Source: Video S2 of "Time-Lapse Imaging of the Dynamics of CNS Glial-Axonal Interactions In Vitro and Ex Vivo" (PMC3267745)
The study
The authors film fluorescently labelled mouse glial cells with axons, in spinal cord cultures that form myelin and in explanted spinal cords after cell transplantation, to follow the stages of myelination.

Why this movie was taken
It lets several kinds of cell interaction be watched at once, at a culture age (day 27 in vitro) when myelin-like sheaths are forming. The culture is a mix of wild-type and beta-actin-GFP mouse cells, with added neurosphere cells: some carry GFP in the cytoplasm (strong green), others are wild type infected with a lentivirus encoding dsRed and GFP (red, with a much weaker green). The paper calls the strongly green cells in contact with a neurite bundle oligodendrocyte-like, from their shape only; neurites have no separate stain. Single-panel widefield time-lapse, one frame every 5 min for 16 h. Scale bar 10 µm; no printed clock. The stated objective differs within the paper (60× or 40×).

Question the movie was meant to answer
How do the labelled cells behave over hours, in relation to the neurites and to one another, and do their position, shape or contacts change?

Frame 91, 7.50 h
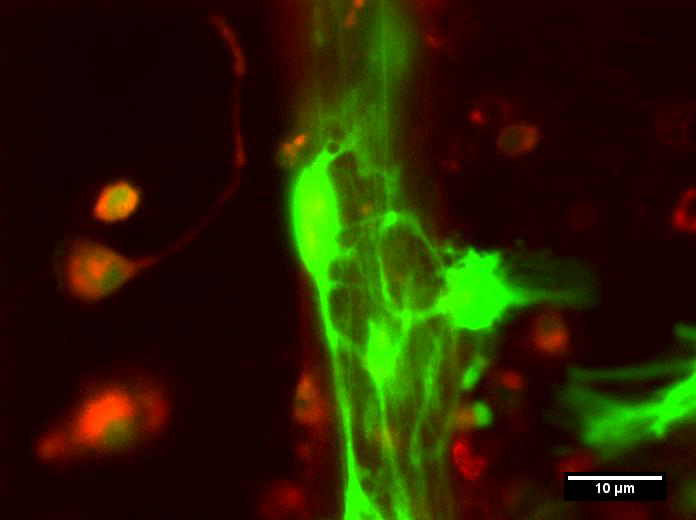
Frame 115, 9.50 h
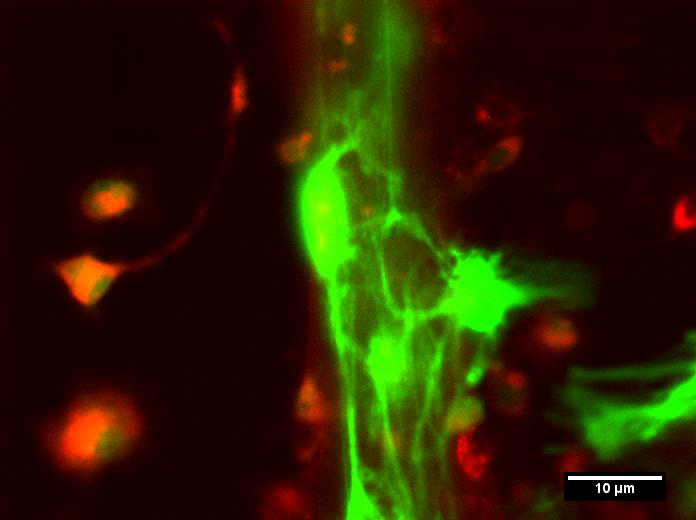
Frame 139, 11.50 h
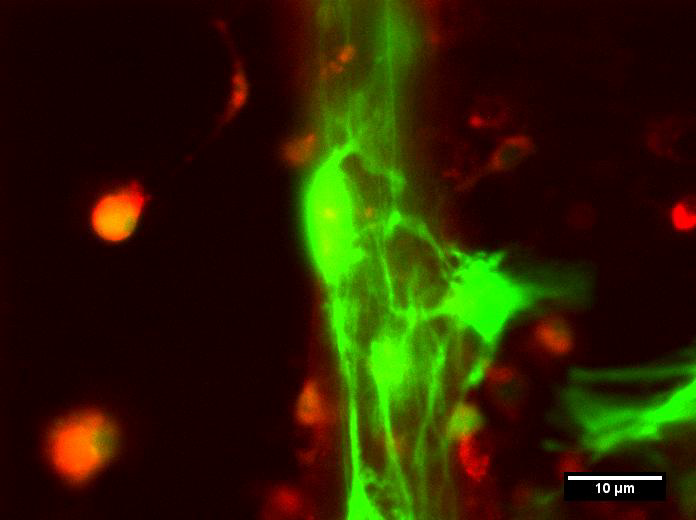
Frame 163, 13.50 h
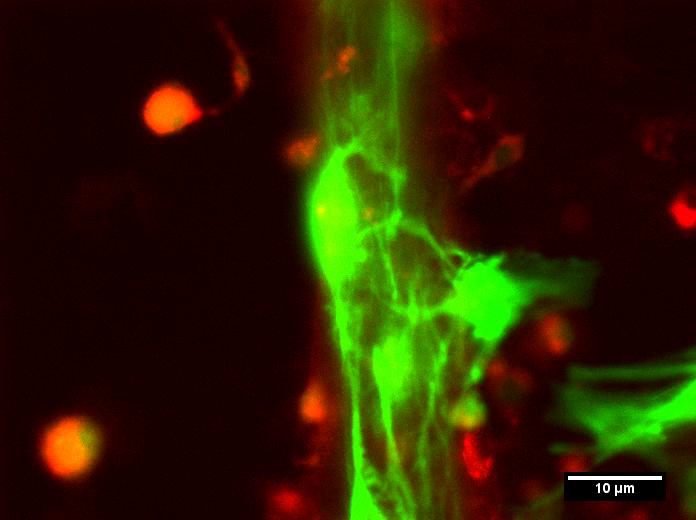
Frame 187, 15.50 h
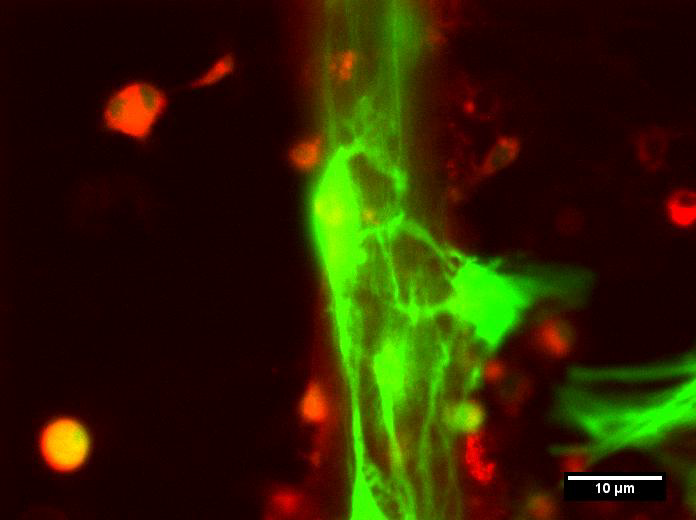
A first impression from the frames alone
GFP lost in one five-minute step while dsRed remains as a ballooned rim. Seen: the notes' five-minute sampling places the GFP loss between 10.33 and 10.42 h. At 10.50 h a hollow dsRed rim about 7 µm wide is left, with a dense dsRed mass facing the migrant. Known: membrane rupture releases small soluble proteins. Inference: this is lytic death, and dsRed is kept because it forms larger assemblies or is bound to membrane or organelles. The two proteins would then act as a built-in size or compartment test for rupture.

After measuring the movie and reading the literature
Dying cell loses green label, keeps red
In one dying double-labelled cell, all visible green protein disappeared within one five-minute frame while most of the red signal stayed in an emptied husk, which fits a burst membrane but does not show why the red stayed.

Rupture could not be tested directly: there is no dye, membrane marker or raw data, and only one clearly dsRed-positive cell (1 of 1) shows the event.

The first reader's observation holds. A small cell carrying red and green label sits off the bundle beside a migrating cell. Its green signal is steady for two hours (100-113 thousand display units, 123 thousand in the last frame), then disappears between frames 125 and 126, at 10.33-10.42 h. At matched red brightness, median green falls from 76-91 to 1-2. Red shows no drop at that frame (656 to 684 thousand for the touching pair) but is about 14% lower 25 minutes later, and clipping hides moderate changes. An emptied red outline, 6.6-7.0 µm by the printed bar, remains with a dense red body toward the migrant. It is not larger than the earlier cell, so swelling is not shown. Bundle and background do not step.

The likely biology is permeabilisation or rupture of a dying cell (inference, about 80%), with soluble GFP escaping. Acid quenching in a phagosome is less likely, because the husk still projects outside the migrant when green is gone. Contact and green loss fall in the same five-minute interval, so a trigger cannot be assigned.

Why red stays is open. The dense body does not spread into the outline, which favours bound or enclosed red. Several measurements go the other way. Before rupture the dense zone also held the most green, so it may have been ordinary thick cytoplasm. Red inside the husk falls from 31 to 18 units in ten minutes, as a slowly leaking protein would. The reader's 'larger assemblies' is also weakened: DsRed-Express2 is a tetramer, yet only 3-5% pellets in lysates. A built-in size or compartment test is therefore not supported by this cell.

A green sphere elsewhere loses green in one frame (74 to 0.3), leaving a diffuse red disc that fades. It is too dim to call dsRed, so it is one partial repeat. Neither of two other movies opened has a red channel.

The source paper already calls this a dying cell engulfed by a microglial cell, and Fig. 4D shows the red rim. The nearest mechanistic paper opened describes a swelling bleb followed by sudden loss of a soluble dye. What is left as new is the unreported two-colour split in one cell: a new case of a known kind.

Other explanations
1. Size-selective leak (GFP about 27 kDa out, dsRed tetramer about 100 kDa slower): about 35% as the reason red stays. For: tetramer, falling interior red, diffuse red disc of the sphere. Against: dense red does not even out through the husk.
2. Acid quenching of GFP with acid-stable dsRed: about 8%. For: contact closes in the same interval and engulfment follows. Against: complete in 5 min while the husk projects outside the migrant.
3. Focus change: about 3%. Red rim and body are visible in the same frame and green does not return through frame 139.
4. Splice, gain or compression artefact: under 2%.
5. Green as red bleed-through: under 2%; the same red brightness carried green 76-91 before and 1-2 after.
6. Contact or biting by the migrant as trigger: about 25%, compatible with rupture; order untested.
7. Retained red is partly autofluorescence or lysosomal material: part of the 20% above; untested.

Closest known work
Nearest for the event: PMC3267745 (passages opened): the same cell, reported as dying and engulfed by a microglial cell.
Nearest for the mechanism: PMC8167089 (passages opened): in induced ferroptosis cells round, form a single swelling bleb, then lose membrane integrity and Fluo-4 dye, filmed every 5 min. Same: abrupt loss of a soluble fluorophore. Differs: small dye, induced death, no second retained protein.
PMC10657445 (passages opened): small-dye entry and LDH release can be separated in lytic death, so size-dependent release is an established question; population assays.
PMC12779560 (passages opened): ballooning when rupture is blocked in necroptosis.
PMC2678115 (passages opened): DsRed-Express2 is a tetramer with little higher-order aggregation.
PMC4553390 (passages opened): microglia clearing dying neurons in zebrafish; no two-protein split in the passages read.
PMC7612538 (abstract opening only): reporter of apoptosis and efferocytosis.
Left as new: only the unreported green/red split in this one cell. Ten title-and-abstract searches found no paper on paired GFP and DsRed-Express2 at lysis; a full-text report may exist.

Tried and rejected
Splice, focus, gain and display scaling: no step at frame 126 in bundle or background; a lower-left cell dips about 12% one frame later and recovers.
Bleed-through: rejected.
Whole-field step search: 46 hits, most near moving cells and not checked one by one; it recovered the target (frame 126) and found the sphere (frame 7). The frame-130 hit at (489,409) is a transient green rise and return.
Red-free lamella as evidence that dsRed is organelle-bound: only 0-57 edge pixels, inconclusive.
Red-only bodies on the right as earlier ghosts: no green-loss event seen in sampled frames.
My first draft gave compartment or binding 60%; lowered to 45% because green was highest in the dense red zone before rupture and interior red falls afterwards.

